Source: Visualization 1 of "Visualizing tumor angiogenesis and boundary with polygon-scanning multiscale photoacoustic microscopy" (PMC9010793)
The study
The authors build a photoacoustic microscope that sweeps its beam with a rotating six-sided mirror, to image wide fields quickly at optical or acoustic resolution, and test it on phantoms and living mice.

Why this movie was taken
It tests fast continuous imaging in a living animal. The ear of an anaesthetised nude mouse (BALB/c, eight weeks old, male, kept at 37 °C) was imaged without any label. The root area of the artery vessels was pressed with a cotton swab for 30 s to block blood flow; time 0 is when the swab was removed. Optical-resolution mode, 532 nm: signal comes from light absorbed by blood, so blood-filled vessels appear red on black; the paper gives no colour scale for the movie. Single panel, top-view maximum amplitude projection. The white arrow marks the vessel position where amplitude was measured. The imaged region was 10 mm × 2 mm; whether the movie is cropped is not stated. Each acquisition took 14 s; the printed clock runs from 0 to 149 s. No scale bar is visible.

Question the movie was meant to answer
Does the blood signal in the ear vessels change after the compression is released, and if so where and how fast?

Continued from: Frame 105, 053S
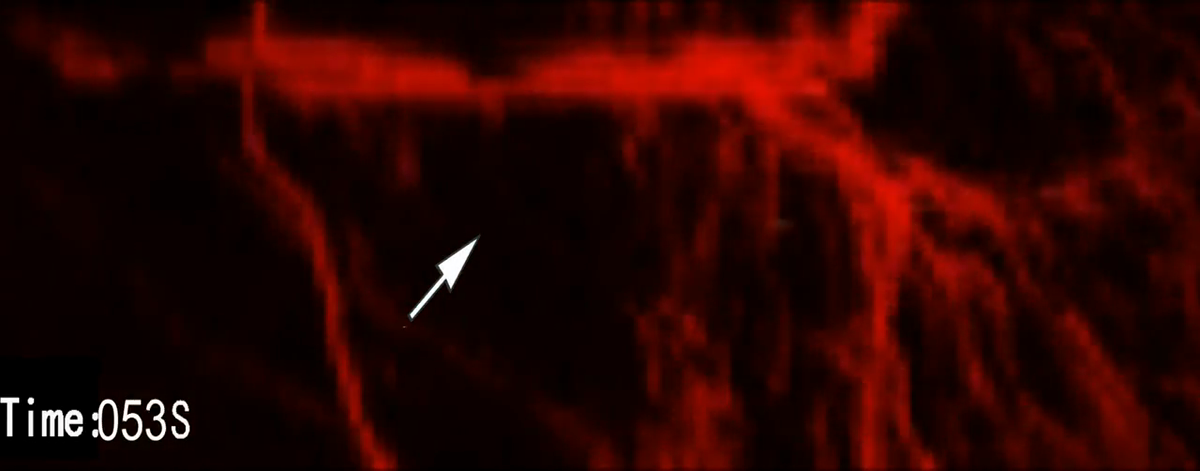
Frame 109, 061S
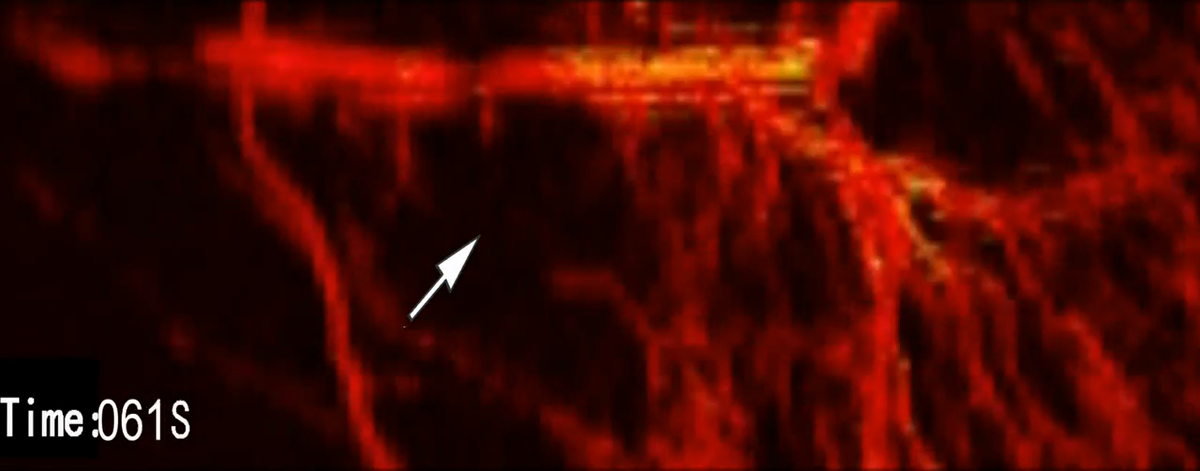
Blood reaches the edge of the empty territory through a short curved vessel, as it did on the first pass; this replay adds no independent evidence. The vessel begins abruptly in the dark tissue and bends down into the fine network, now denser between trunk and fan. I noted no such vessel in the earlier bright scan at 023S, so refilling is likelier than brightness alone. Its blunt end may mark where blood-filled lumen gives way to drained or collapsed vessel, though it could also dip out of focus.

Everything is static through 059S and changes in one step at 061S. Haemoglobin signal and background rise together, while the short side branches below the trunk look narrower and crisper, so better focus probably contributes. The trunk stretch nearest the arrow instead weakens to a gap, separating its side branch. Higher gain cannot explain that loss; local constriction, ear shift or a scan-line fault could. The arrowed site still shows no resolved vessel.

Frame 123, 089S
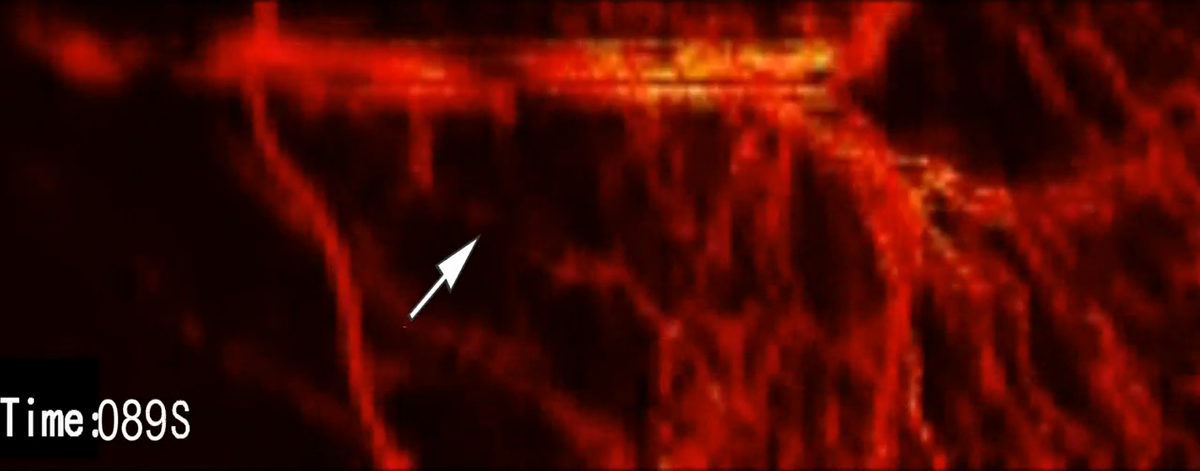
The large vessels hold a near-steady blood volume, while the small vessels bordering the empty territory make modest gains; as a replay, this confirms nothing independently. At 067S a faint hook appears at the end of the trunk branch beside the arrow, and it stays traceable at 075–079S although haemoglobin signal falls across the whole bed. Brightness alone therefore cannot explain it, and late filling of a narrow vessel remains plausible. The hook is barely resolved by 085–089S, so filling may be intermittent, or the segment may drift out of focus.

The curved vessel on the other side persists through the same dip and is clearly stronger once the bed brightens again. Its end changes from blunt to sloping, which weakens my 061S suggestion that it marked a fixed limit of filled lumen.

The trunk's gap closes at 067S, reappears as a weak stretch at 085S, then is partly bridged by streaks at 089S as the ear shifts. This favours movement or focus over sustained constriction. The arrow tip still lacks a clear vessel.

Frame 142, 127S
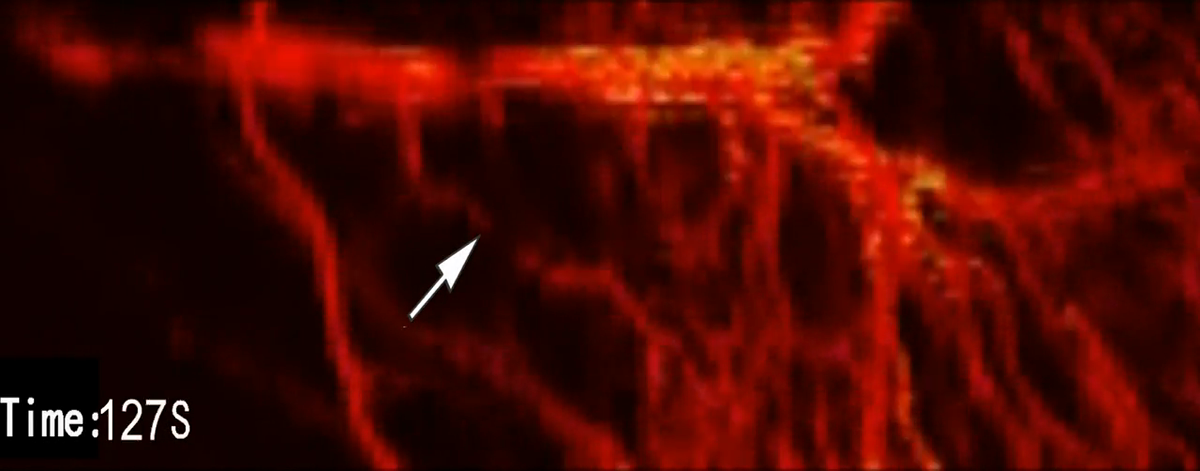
Blood is now filling the small vessel beside the arrow, while the large vessels stay on their plateau; as a replay, this adds detail rather than independent evidence. The hook is barely resolved through 095S, then joins its trunk branch faintly by 101S, even though the trunk's haemoglobin signal drops in that scan, and strengthens at 105–109S. At 115–121S it is brighter still but looks like a short, detached segment, and at 127S it rejoins the branch and runs to the arrow tip. Late filling of a narrow, high-resistance vessel fits its overall gain.

The curved vessel opposite fades at 115–121S while the hook's segment strengthens, then extends toward the arrow at 127S, leaving a short gap. Uniform gain cannot explain these opposite changes; intermittent red-cell passage or uneven focus could.

The ear shifts at 127S, and the trunk stretch nearest the arrow, bridged at 115S, gaps again as the hook and curved vessel change shape. Better positioning may therefore account for some of the new continuity.

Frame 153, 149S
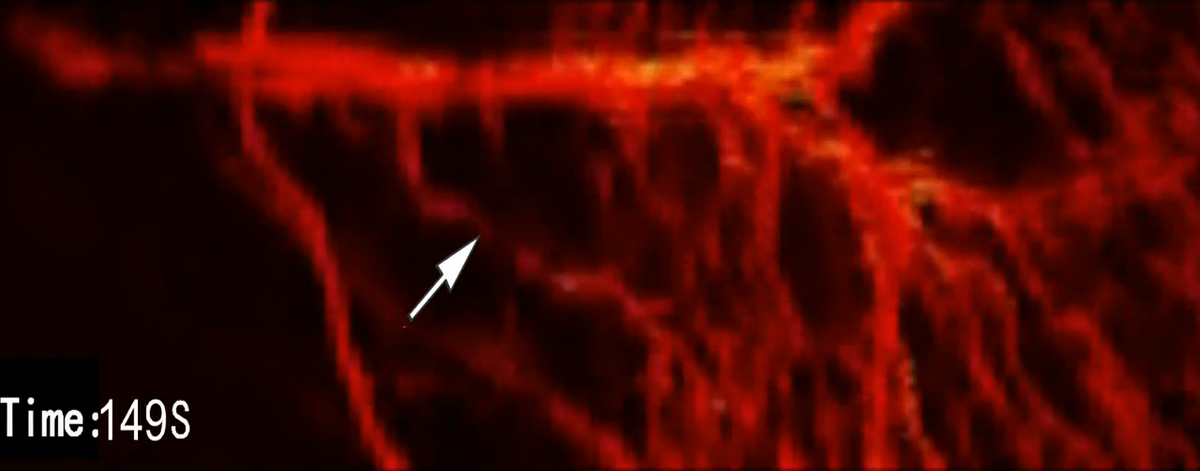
The small connecting vessel beside the arrow still holds blood at the end of the recovery, while the large vessels stay on their plateau; as a replay, this adds detail rather than independent evidence. At 135S the hook looks like a short, detached segment again, although that segment brightens, and the curved vessel opposite fades. At 141S the hook rejoins its branch and the curved vessel recovers, and by 149S the hook reaches the arrow tip with a stronger signal although the trunk's haemoglobin signal has fallen slightly. A brighter scan therefore cannot explain the hook's gain, so a filled narrow vessel remains likely. The short gap beyond it stays weak, leaving a continuous connection unproven.

The 135S pattern repeats that of 115–121S and arrives with an ear shift, so I now think uneven focus likelier than the intermittent red-cell passage I suggested at 127S.

The trunk's gap nearest the arrow closes at 149S, again as the ear shifts, which argues against lasting constriction. The fan's branches keep their courses and calibre.

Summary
The ear's arteries feed branching small vessels that drain into veins, and haemoglobin absorption shows where red cells fill them. When root compression ended (000S), the descending branch, the fan's stems and part of the trunk still held blood, while the trunk beside the fan was a thin line and the central territory looked almost empty. Large vessels recovered first: that trunk stretch was about four times as wide by 008S, with little certain gain after 016S. Fine strands between trunk and fan filled over about 15–80S, and a short curved vessel reached the edge of the empty territory at 060S. A small hooked vessel beside the arrow appeared faintly at 068S, recurred from 098S and reached the arrow tip by 126S. This order fits restored pressure filling wide vessels before narrow, high-resistance ones, though arteriolar relaxation may contribute. The whole-field rise at 024S and dips at 052S and 074S are probably largely optical, because the background follows them. The second pass is a replay of the same scans, not a second experiment.

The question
Yes, blood signal changes after release, and the movie shows where clearly but how fast only partly. The scans at 016S and 052S are similarly bright; between them the trunk does not widen, but the network below it carries clearly more blood. Comparing 000S with 060S and 154S also shows gains beyond the fan. The arrowed site lags: it is empty at 052S and 060S, and a small vessel reaches the arrow tip by 126S, persisting at 154S. Large vessels thus recover mostly within about 16 s, the arrowed vessel after one to two minutes. The picture changes every 6–8 s on the printed clock, about half the stated 14 s per acquisition, so absolute times are uncertain, and ear shifts and changing brightness or focus prevent precise rates. Without a pre-compression image, full recovery or overshoot cannot be judged.

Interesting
The late vessel beside the arrow lines up with the curved vessel across a short, weak gap. It may be a collateral link filling from both ends, where a small pressure difference delays the middle. I am moderately sure of late filling, unsure of the connection. Faster, focus-tracked imaging with flow measurement, repeated across compressions, would test it.

The descending branch and fan stems kept blood at release while neighbouring tissue looked drained. They may be veins holding trapped blood, or arteries incompletely emptied. The retention is clear, the vessel type unknown. Multi-wavelength oxygenation imaging before, during and after compression could distinguish them.

The trunk near the arrow alternates between gapped and continuous. When it looks continuous, as at 112–124S and 134S, the hook often looks detached and the curved vessel fades; when it gaps, both usually extend. Changes linked across separate vessels point to ear movement or focus rather than local constriction. Depth-resolved scans with motion correction, then a topical vasodilator, would separate these.

